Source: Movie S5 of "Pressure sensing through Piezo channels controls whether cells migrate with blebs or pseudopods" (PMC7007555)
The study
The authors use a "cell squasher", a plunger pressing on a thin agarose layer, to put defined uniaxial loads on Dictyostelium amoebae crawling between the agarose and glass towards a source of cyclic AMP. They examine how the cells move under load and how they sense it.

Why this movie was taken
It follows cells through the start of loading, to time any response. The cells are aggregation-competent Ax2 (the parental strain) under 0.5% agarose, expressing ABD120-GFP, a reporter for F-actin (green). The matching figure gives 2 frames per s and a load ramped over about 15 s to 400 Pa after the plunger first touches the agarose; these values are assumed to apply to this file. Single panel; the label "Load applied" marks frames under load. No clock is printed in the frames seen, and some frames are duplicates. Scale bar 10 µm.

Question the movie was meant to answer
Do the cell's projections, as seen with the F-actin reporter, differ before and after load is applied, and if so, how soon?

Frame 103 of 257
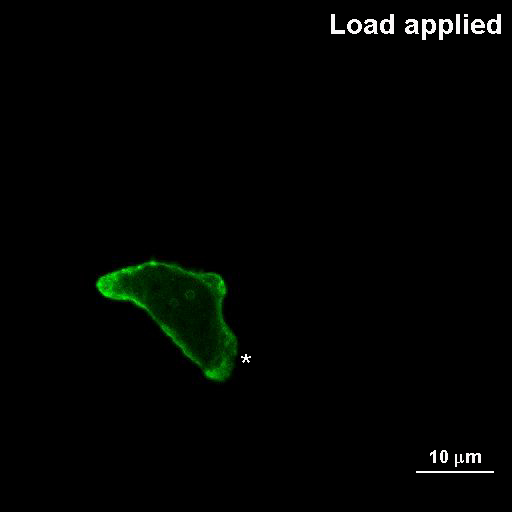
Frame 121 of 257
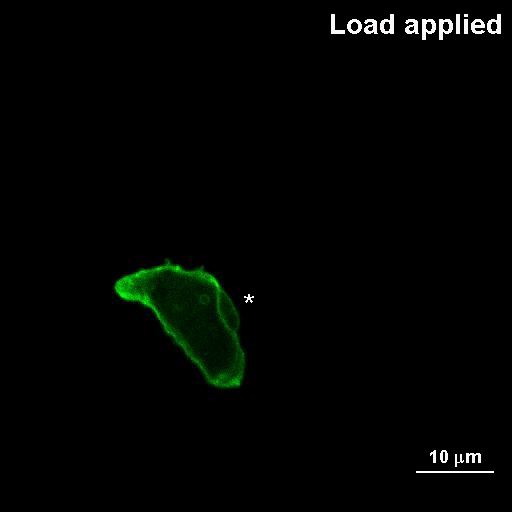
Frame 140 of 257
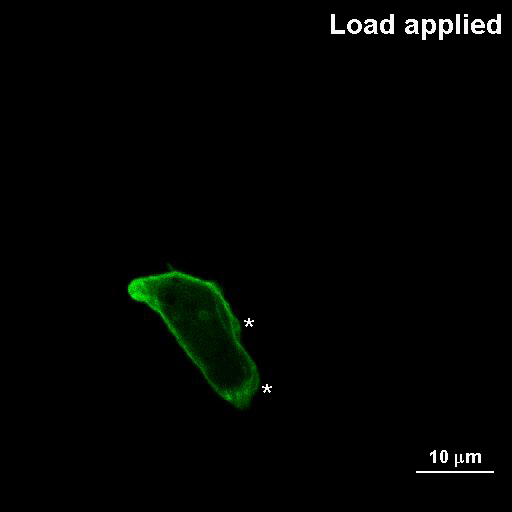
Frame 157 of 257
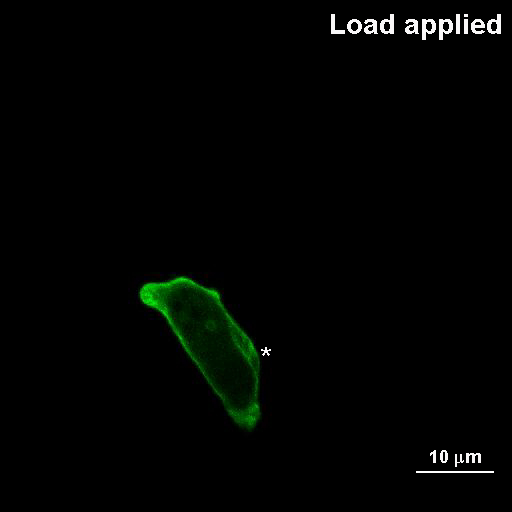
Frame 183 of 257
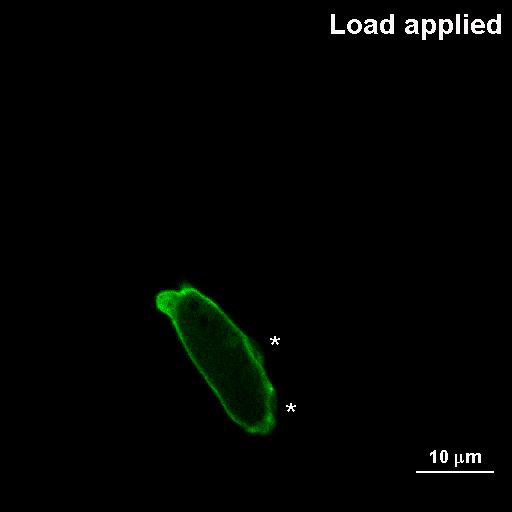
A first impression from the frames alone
Successive front or flank projections become near-stationary teeth that the cell body slides past. Seen: the upper front corner of frame 102 moves only about 2 µm by frame 167 while the rear advances by about three times as much. The wedge (196-255) and the last projection (233-255) also hold their place along the travel direction, so two teeth stand on the flank together at 242-255. The notes describe the later two; the first corner appears to behave the same way, making three in series. Each passes from a bulging bleb or corner to an angular, actin-bright point, and then ends nearer the rear as the cell moves on. Inference: blebs may lay down lateral holds against gel or glass that give traction under load, a use of blebs beyond advancing the front. Alternatively, parts of the flank cortex may simply be at rest while the rear is drawn forward.

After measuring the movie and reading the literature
Side bumps stay put while amoeba moves past
In one squeezed amoeba, three bumps on its side moved little while the cell slid past them, but the smooth side of the cell also stayed nearly still, as it did without squeezing, so the film does not show that the bumps are grips.

The tests that would show traction (gel displacement, close-contact imaging, adhesion mutants) cannot be run on these files. What can be asked is whether the projections on this squeezed amoeba's flank behave differently from the rest of its flank.

The movement described is partly as stated. In one cell, three of three projections advanced more slowly than the rear, and two of three were at rest along the axis. The wedge moved 0.04 µm while the rear advanced 7.0 µm (frames 194-255), though its tip shrank 2.1 µm sideways. The last projection was at rest over 242-255, only nine distinct frames. The first corner was at rest until about 142, then drifted forward at two thirds of the rear's speed and flattened without becoming a sharp tooth. Two teeth do stand together at the end. Absolute distances are uncertain because the scale bars of the movie and Fig. 2A disagree, and a brightness jump at 226 inflates late actin signal.

The first reader named equally stationary smooth flanks as a refuting result. The middle of the opposite, tooth-free flank shifted 0-1 px per four distinct frames in four of four loaded windows, where travel with the rear would give 3.4-6 px; a second run gave 2 px for one window. It was equally still before load and in one unloaded cell. A synthetic moving cell gave its true shift. So flank rest needs neither load nor teeth. The measurement is coarse: correlations are modest, two rear-zone control windows read low, and a creep of up to 0.5 px/frame, against 0.05 for the wedge, leaves open that the wedge is more firmly fixed.

Speed gives mixed evidence. Under load the cell was slow in the one toothless interval (rear 0.65 px/frame) and faster with the wedge (rear 1.46, front 1.88; before load 1.41 and 1.53). That favours a hold. But the rear sped up while the wedge was only forming, and the front slowed to 0.75 with the wedge present. Cause is untested.

The simplest reading is that the flank cortex is nearly at rest and old projections keep their place as the body passes. The motion is measured in two cells; the mechanics are inferred.

Driscoll and colleagues reported stationary side protrusions in migrating Dictyostelium, near stationary contact peaks. What is left as new is a bleb-derived example under load, in one cell. The source paper shows this cell in Fig. 2A, but nothing I read there analyses where old blebs go; its other figures were not opened as images.

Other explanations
(a) Teeth are lateral holds that give traction (reader's proposal). The needed tests, gel displacement, contact imaging and adhesion mutants, cannot be run on these files. For: the wedge is fixed along the axis while the rear moves 7 µm; under load, rear/centroid/front speeds were 0.65/0.72/0.52 px/frame without a tooth (168-183) and 1.46/1.63/1.88 with the wedge (196-226); the front with the wedge was also faster than before load (1.88 against 1.53). Against: the smooth flank is nearly as still; the rear reached 1.54 while the wedge was only forming (183-196); at 226-242, with the wedge present, the front slowed to 0.75; before load the rear moved at 1.41 with no such tooth; the wedge tip retracts 2.1 µm sideways; the paper finds paxillin puncta dispersing under load. One toothless interval of 10 frames cannot show cause. About 12%.
(b) Stage or gel drift making features look fixed. Against: front and rear advance while both flanks stay still; a matching steady drift is unlikely. The large field shift at frames 60-98 precedes the window. Not excluded without a fiducial; about 5%.
(c) Pixel-grid or compression pattern mimicking still cortex. Against: the synthetic moving cell and most rear-zone windows travel, although the synthetic cell was not recompressed. About 3%.

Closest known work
Nearest: PMC3305346 (Driscoll et al. 2012; opened, keyword passages). In migrating Dictyostelium, curvature bumps at the sides are stationary relative to the surface, lie near stationary contact-region peaks in interference reflection, and record past protrusion. Same: stationary side projections passed by the body. Left as new: an example from blebs, under agarose and applied load, in one cell.
PMC4598863 (ForA under agar; opened, passages): cites earlier work that F-actin in migrating Dictyostelium moves rearward much more slowly than the cell; no teeth.
PMC7007555 (source, opened): same cell, no such analysis.
PMC5051935 and PMC12019219 (openings in search results only): bleb-based and friction-based confined migration; not checked for this.

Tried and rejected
Teeth as uniquely immobile: not supported, since the smooth flank is nearly at rest too; whether the teeth are slightly more fixed is unresolved. Teeth linked to cell speed: mixed result, reported under rivals. My earlier statement that front advance was no larger with the wedge was wrong and is withdrawn (1.88 against 1.53 px/frame before load). Load as a requirement for flank rest: rejected, because it is present before load and in sm01. Lags of 8-12 frames were too weak or unstable in several windows to rely on alone. Late brightness not used because of the jump at 226.

